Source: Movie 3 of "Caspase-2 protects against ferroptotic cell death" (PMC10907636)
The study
The authors remove caspase-2 from human cancer cells carrying mutant p53, by siRNA or CRISPR/Cas9, and test how the cells respond to drugs that induce ferroptosis, a non-apoptotic cell death linked to iron and lipid peroxides.

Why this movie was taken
It is the control of a pair. H1299 lung cancer cells overexpressing mutant p53 (R273H) and expressing Cas9, with caspase-2 intact, are treated with erastin (2 µM), a ferroptosis inducer; the companion movie shows CASP2 knockout cells under the same treatment. Single panel: bright field (grey) overlaid with propidium iodide (red), used as an indicator of dead cells. 20x magnification, scale bar 50 µm. The printed clock runs from about 0 h 25 min to 17 h 25 min; over 52 frames this is about 20 min per frame, although the legend says 10 min. It is not stated whether the clock starts at drug addition.

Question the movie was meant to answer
Do control cells with caspase-2 change shape or become propidium iodide-positive during erastin treatment, and if so when, how and how many?

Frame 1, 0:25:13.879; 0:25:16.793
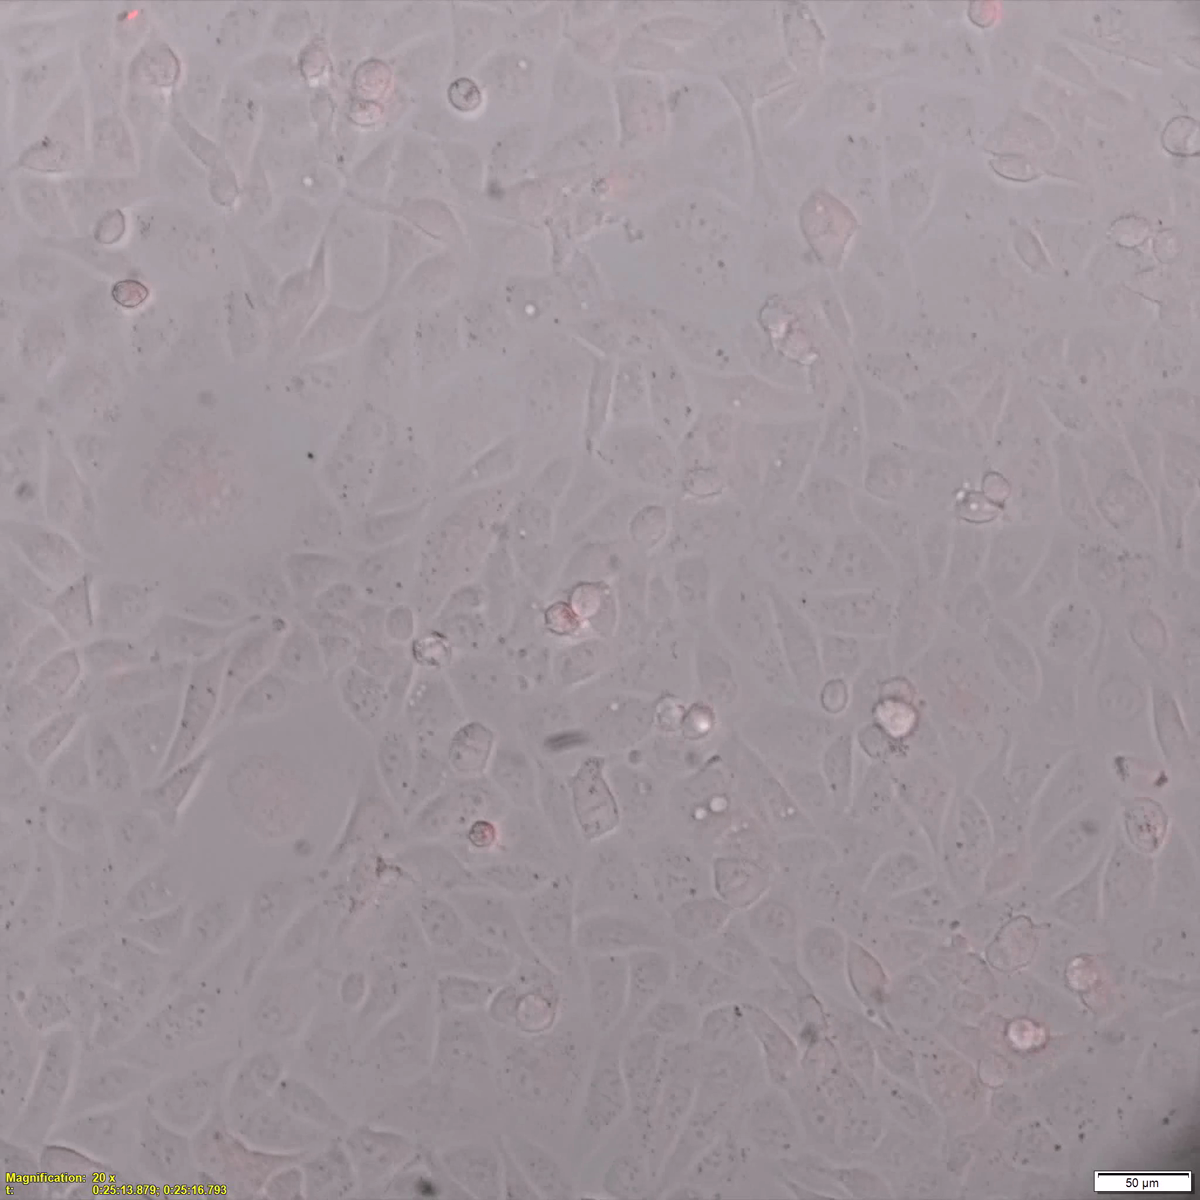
These H1299 lung cancer cells are still mostly alive as an attached, nearly confluent sheet: they lie flat, polygonal to spindle-shaped, with intact outlines and thin processes reaching between neighbours. The smooth areas are either gaps or very thinly spread, probably giant, cells, since two hold a faint, large nucleus-like disc.

From other work, such cells import cystine through system xc⁻ to make glutathione, which GPX4 uses to detoxify the lipid peroxides that iron helps generate. Erastin blocks that import, so glutathione falls and peroxides can build up until the plasma membrane fails. Overexpressed mutant p53 lowers SLC7A11 and glutathione in H1299 cells and sensitises them to blocked cystine import (PMC5379068). Caspase-2 is intact here, so this movie tests whether cells that have it withstand the drug. Propidium iodide is excluded by intact membranes and stains nucleic acids once they rupture, so it reports loss of integrity, not which death pathway caused it.

A scattered minority of cells have rounded up, but only about five objects carry propidium iodide signal that stands out: three small, condensed bodies, all weak, a round cell at the top edge and a bright fragment only a few micrometres across. Other rounded cells, and some flat living ones, share a faint tint that probably is not uptake. This is a baseline of dead or dying cells; with drug timing unstated, it cannot be assigned to erastin. Some unstained round cells may be in mitosis or loosely attached.

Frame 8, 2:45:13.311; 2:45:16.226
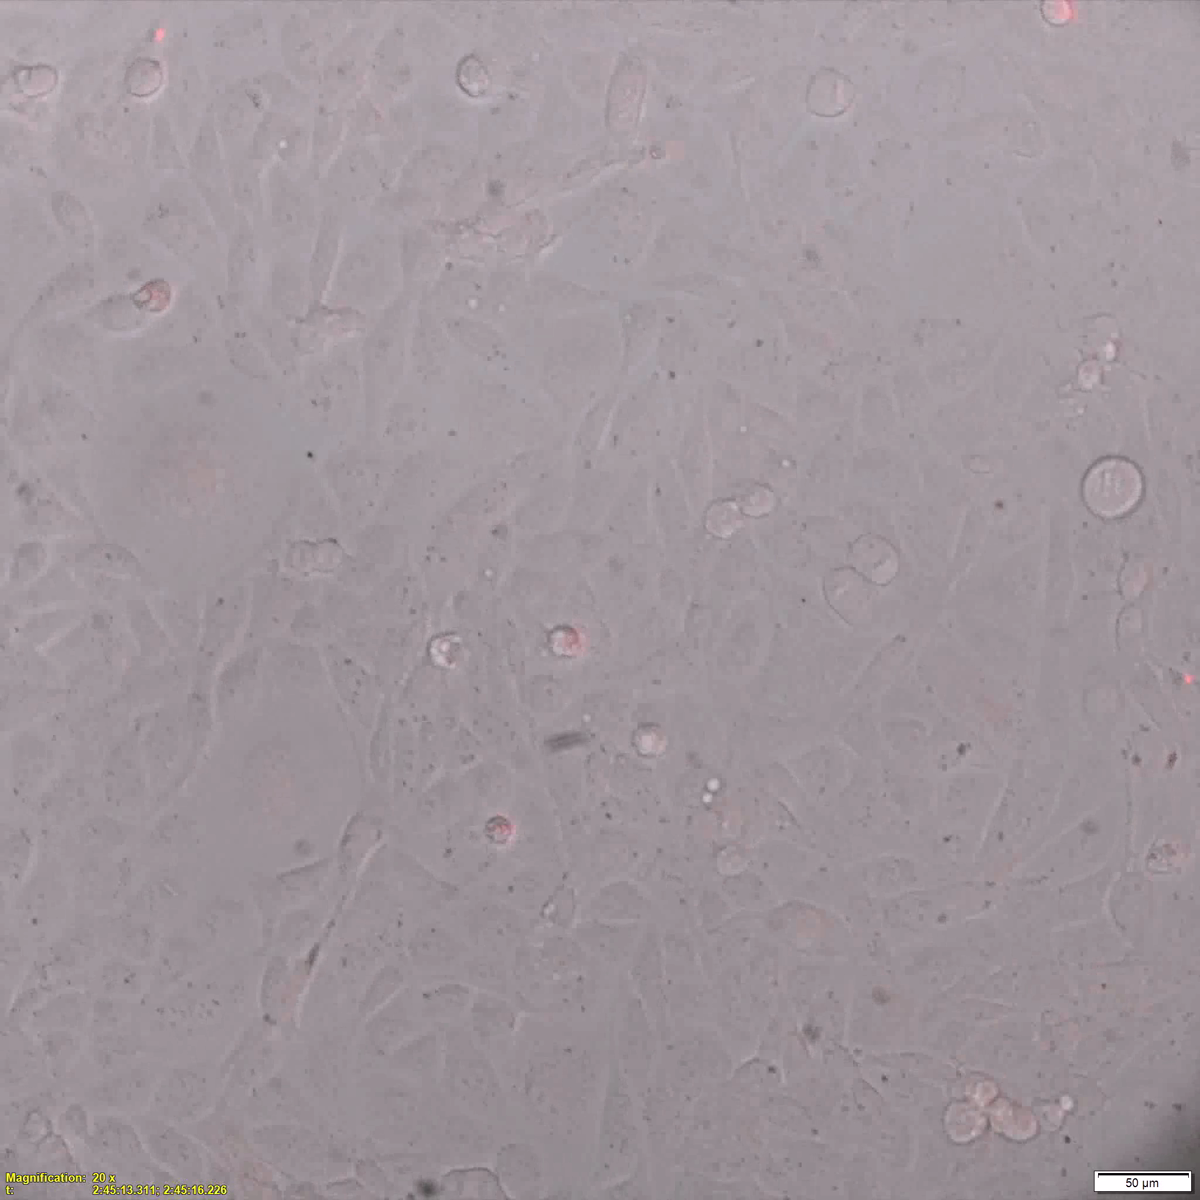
The sheet is still living and proliferating, with no wave of death after 2 h 20 min. Near the centre of the lower right, a flat cell rounds up, shows a plate-like line, becomes two touching round cells within about 20 min, and these then flatten. This sequence is mitosis, since rounding for division reverses and rounding for death usually does not. Other new touching pairs are probably daughters. A very large cell near the right edge stays round for about an hour with line-like internal structures, probably chromosome plates of a polyploid cell. Another near the bottom right gives way to a cluster of at least three round bodies, perhaps a multipolar division; a cell in the upper right does the same at 1:05, and its bodies flatten, so that one probably survived.

Clear propidium iodide signal remains in the bodies that were already positive. Two more stained bodies come in at the margins, at the right edge by 1:45 and at the top by 2:05, already stained when first seen, so their ruptures cannot be timed and one may be the body that was at the top edge before. No cell is seen to become positive. Cystine import may be blocked, but remaining glutathione and GPX4 probably still limit peroxides. Fainter outlines may be focus.

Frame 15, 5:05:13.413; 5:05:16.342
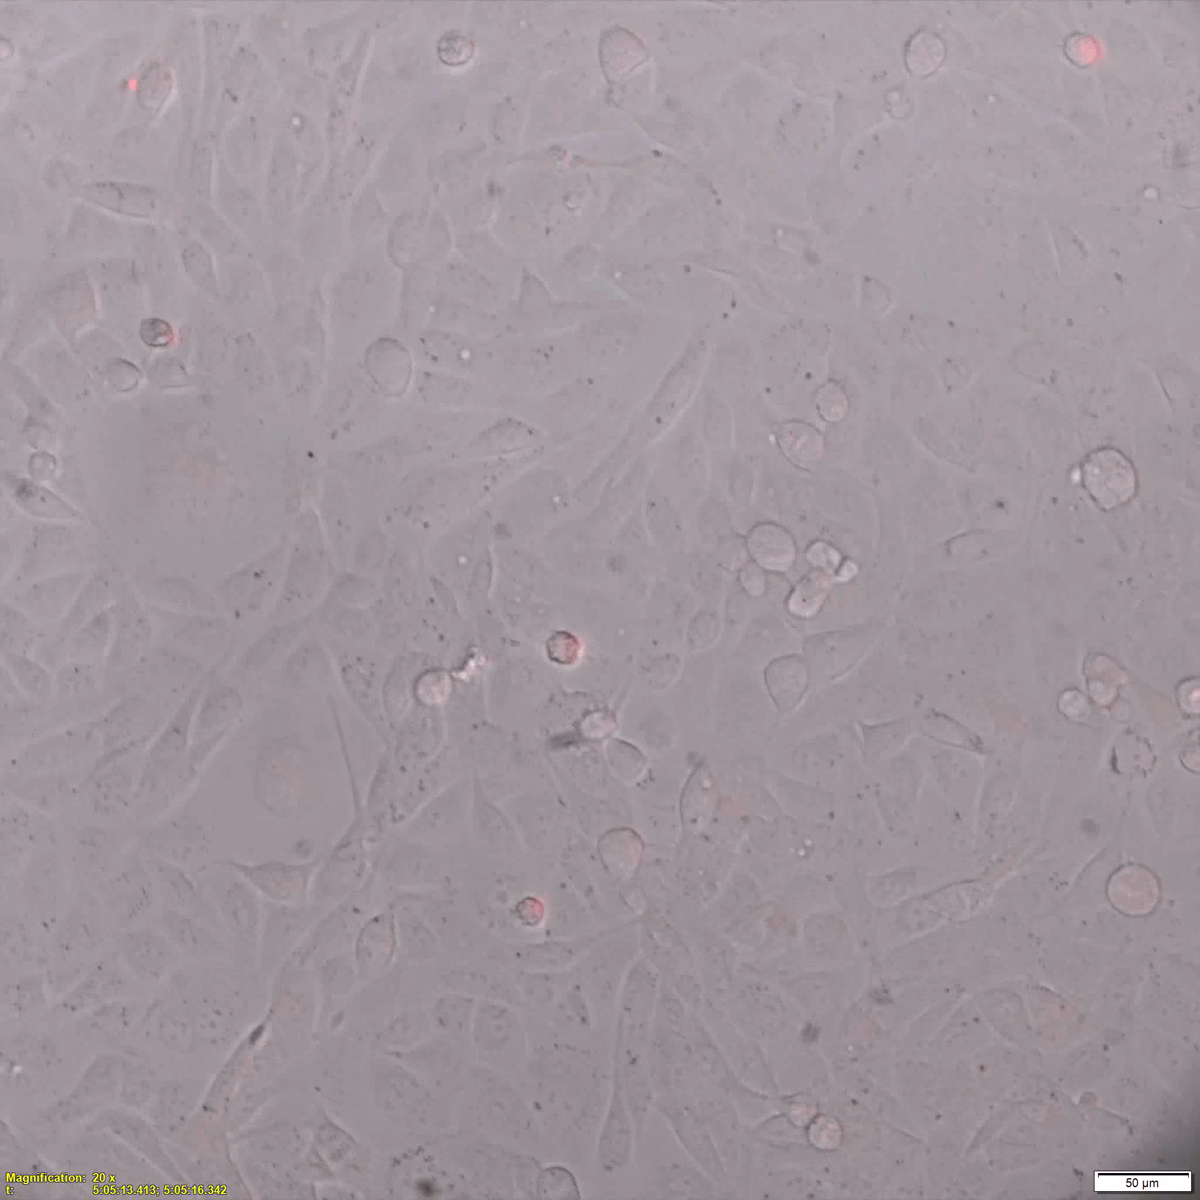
The population is still resisting erastin: most cells remain spread and connected, and clear propidium iodide signal stays confined to the same six bodies. The upper-left and lower-centre ones stain somewhat more strongly than at 2:45, consistent with dye slowly entering older corpses rather than a new wave of membrane rupture.

Division continues, but some attempts look faulty. The giant round cell near the right edge breaks into blebbing lobes at about 3 h 25 min, yet within an hour a single, granular round cell occupies its place while lobes beside it flatten, so failed or unequal cytokinesis is probable. Right of centre, a round cell carries a Y-shaped internal line at 4:45 and becomes three unequal bodies by 5:05. This is probably a tripolar division, the arms of the Y being chromosome plates held between three spindle poles. The earlier lower-right cluster leaves one round cell beside pale, flattened patches, and by 4:45 that cell has also spread, so its other bodies may simply have flattened first.

Near the centre, an unstained round cell hollows into a crescent and by 3:25 is reduced to bright fragments, resembling apoptosis more than ferroptotic swelling, although shape alone cannot settle this. The cell touching the fragments rounds up, blebs at 4:45 and leaves a round and a flatter body, so it is probably dividing. Such isolated losses cannot be attributed to erastin.

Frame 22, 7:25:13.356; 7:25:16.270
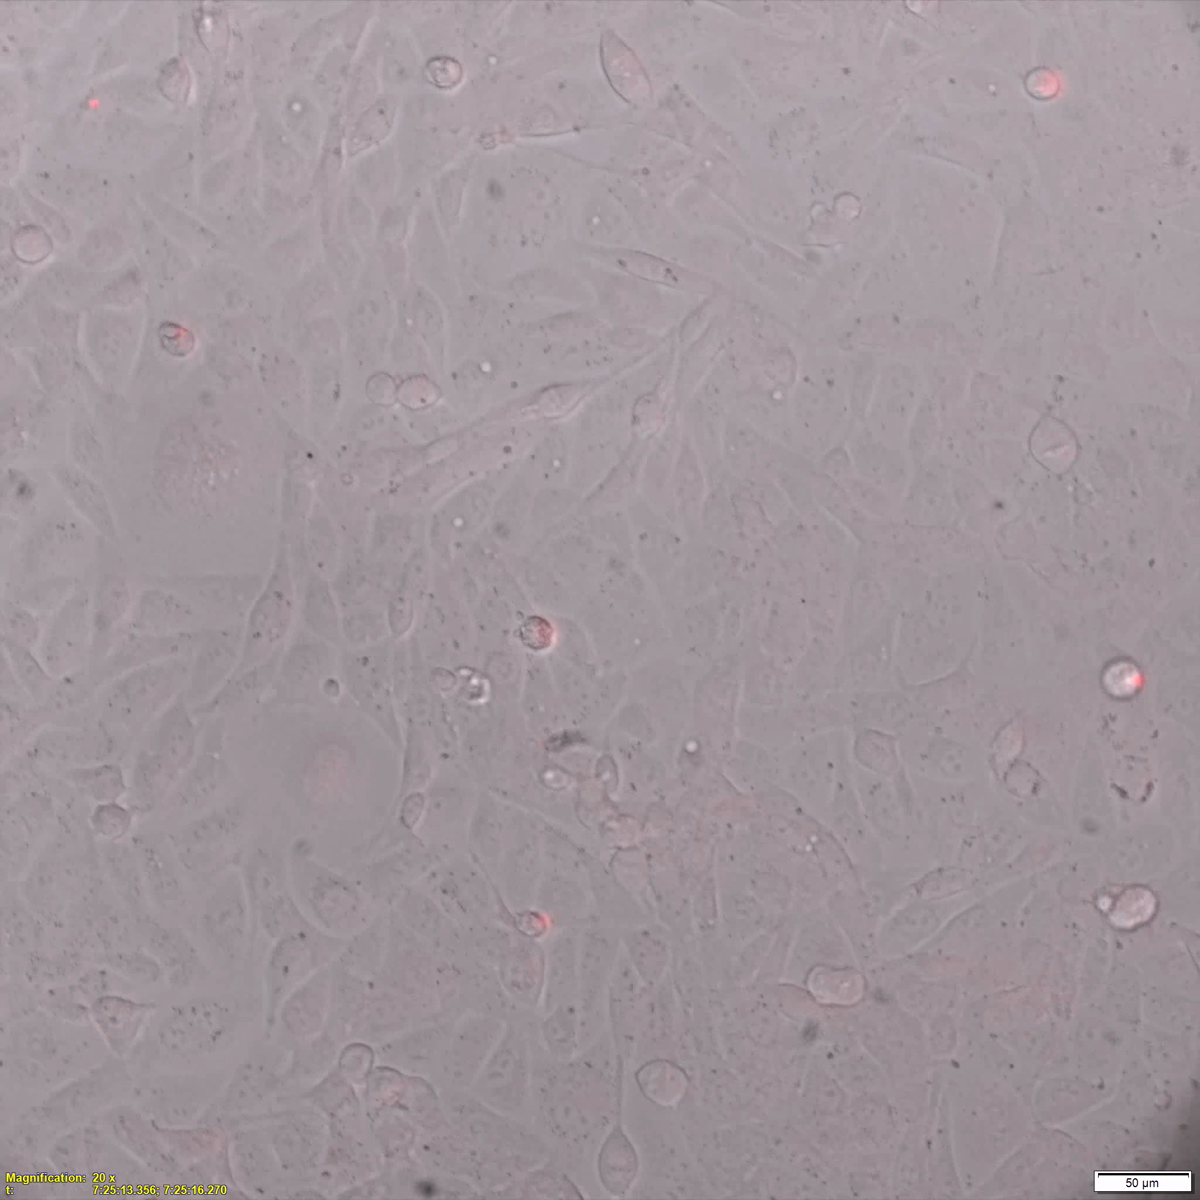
The sheet is still surviving and dividing at 7 h 25 min, so erastin has not yet pushed most cells past their lipid-peroxide defences. Clear propidium iodide signal persists in the same six bodies. The one at the right edge now comes fully into view, but it was already stained at the margin, so its rupture cannot be timed.

Normal mitosis continues: a spindle cell in the lower right rounds up, becomes two bodies about 20 min later and re-spreads. The large round cell beside it fares worse. After staying round for well over an hour, it breaks into bright, blebbing lobes at about 6 h 45 min, then becomes a single granular cell with a side bleb, without propidium iodide. As with the earlier giant cell, failed cytokinesis after a long mitotic arrest is probable, though early death is possible. In the upper left, a cell that stays round for nearly two hours pinches into two unequal, touching bodies by 7:25, a slow division.

The earlier giant cell and the three-bodied cluster right of centre lose their rounded outlines without staining. Re-spreading of all the bodies supports a tripolar division there and argues against early death.

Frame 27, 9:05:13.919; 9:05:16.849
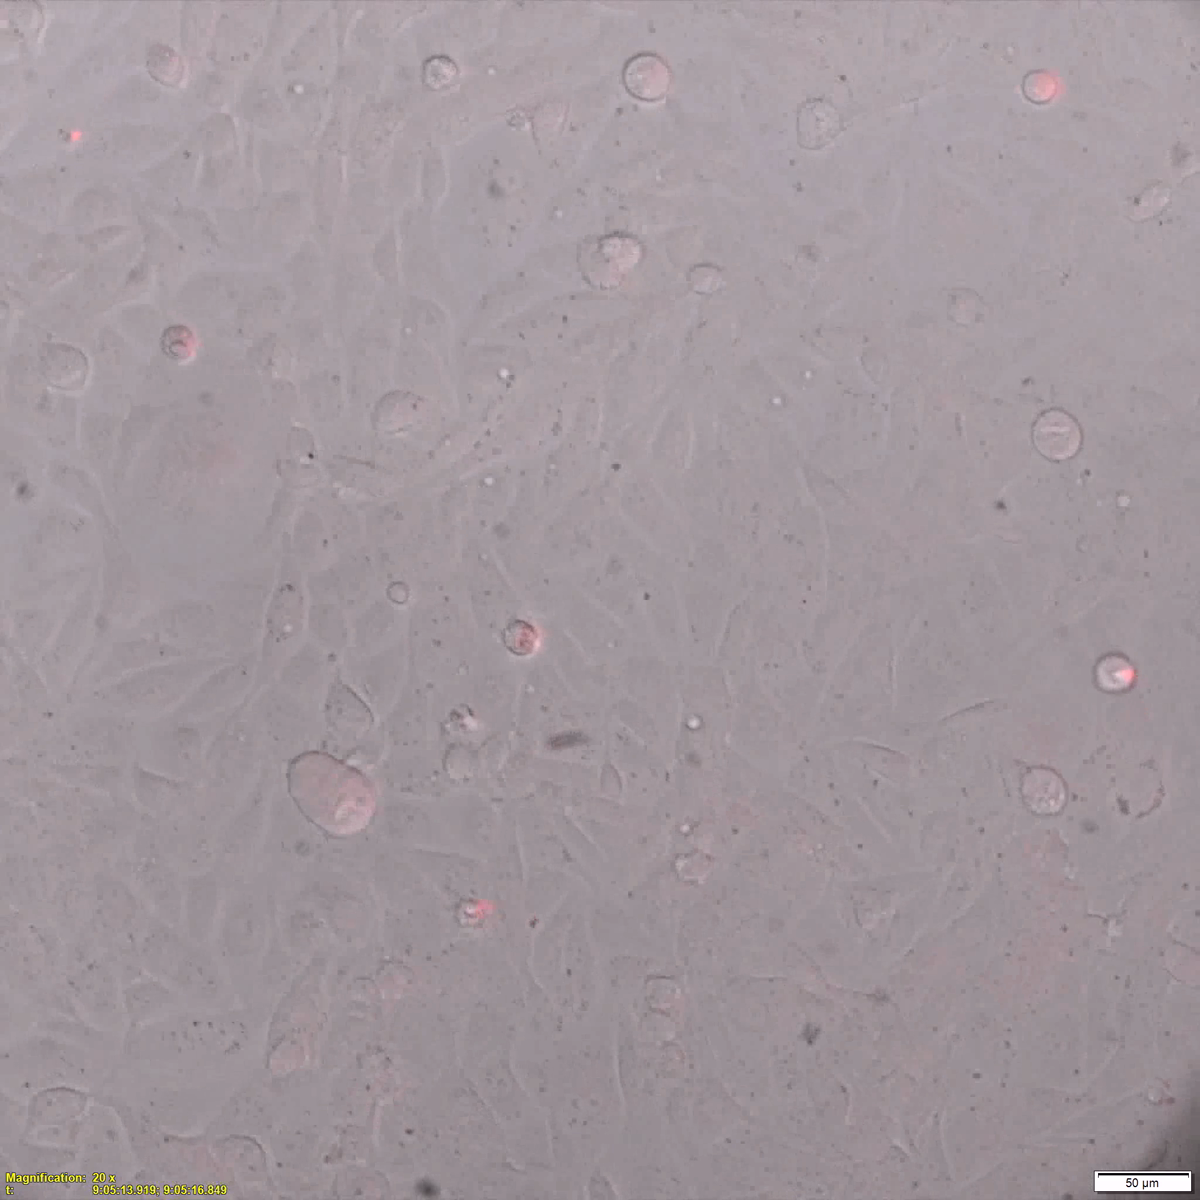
The sheet still withstands erastin at 9 h 05 min: division continues, and clear propidium iodide signal stays with the same six bodies, although the small one in the lower centre stains more strongly from 8:05.

The main change is in the lower left, where one smooth area proves to be a living giant cell rather than a gap. From about 7 h 45 min it pulls in its edges, drawing out pointed corners, and by 8 h 25 min it is a thick ovoid roughly 60 µm long, with neighbours now visible where it had spread. Such retraction needs adhesion release and actomyosin contraction. It could be a polyploid cell entering mitosis or an early step toward death; without clear staining, its membrane probably remains intact.

Near the right edge, a rounding cell keeps a central line, probably a metaphase plate, for well over an hour and a half, suggesting slow or arrested mitosis. In the upper centre, two neighbouring cells round up together by 8:05, one with a plate-like line; bright, blistered lobes and a smaller round body follow, so faulty division or early death is possible, but without clear propidium iodide signal. In the upper left, the two halves of the slow division stay joined and by 9:05 look like one cell again, probably failed cytokinesis. The granular cell near the right edge disappears by 8:25, flattened or detached.

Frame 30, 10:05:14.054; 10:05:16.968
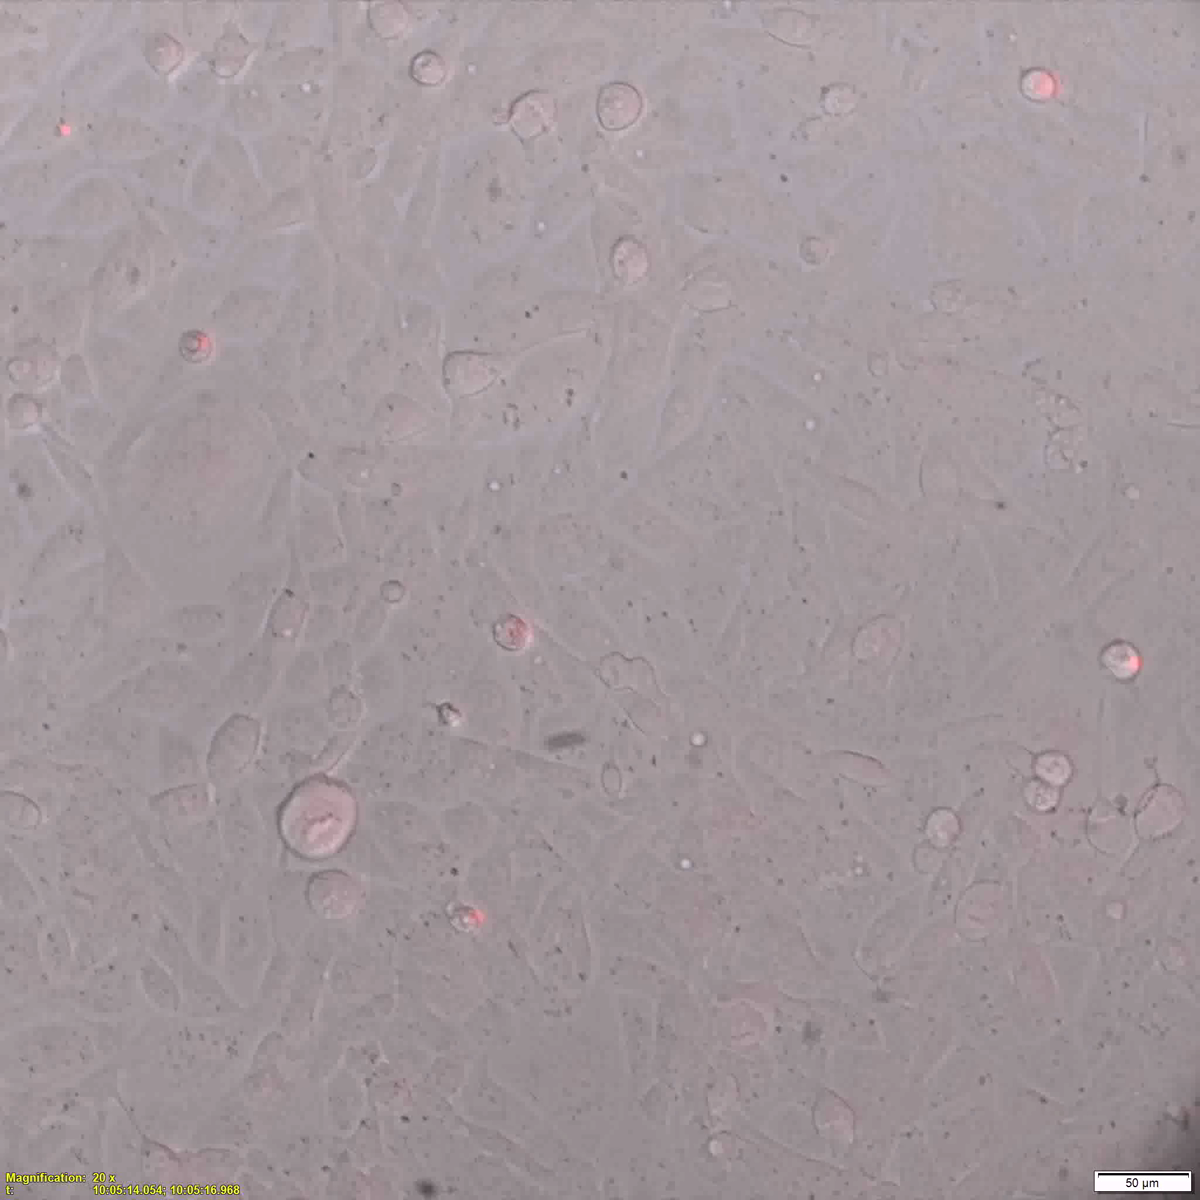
The giant cell in the lower left is probably entering mitosis, the more likely of the two explanations left open earlier. It rounds from an ovoid into a sphere about 40 µm across, and by 10:05 a wavy internal line appears, consistent with chromosomes gathering into a broad, irregular plate. Many chromosomes and possible extra spindle poles could make that alignment difficult. Its pale tint resembles that of other round cells, so it is not clear propidium iodide uptake.

Division continues elsewhere. The rounded cell in the lower right splits into two touching daughters by 9:45, and a tapered cell above the giant also becomes a pair. The cell near the right edge with the long-lasting plate becomes two bodies at about 9:25, then gives way to granular, blistered remnants: either blebbing daughters or early death after slow mitosis, still without clear staining. The blistered cell in the upper centre becomes compact and smoother, weakening the case for its death.

Clear propidium iodide signal stays in the same few bodies, so there is still no ferroptotic wave.

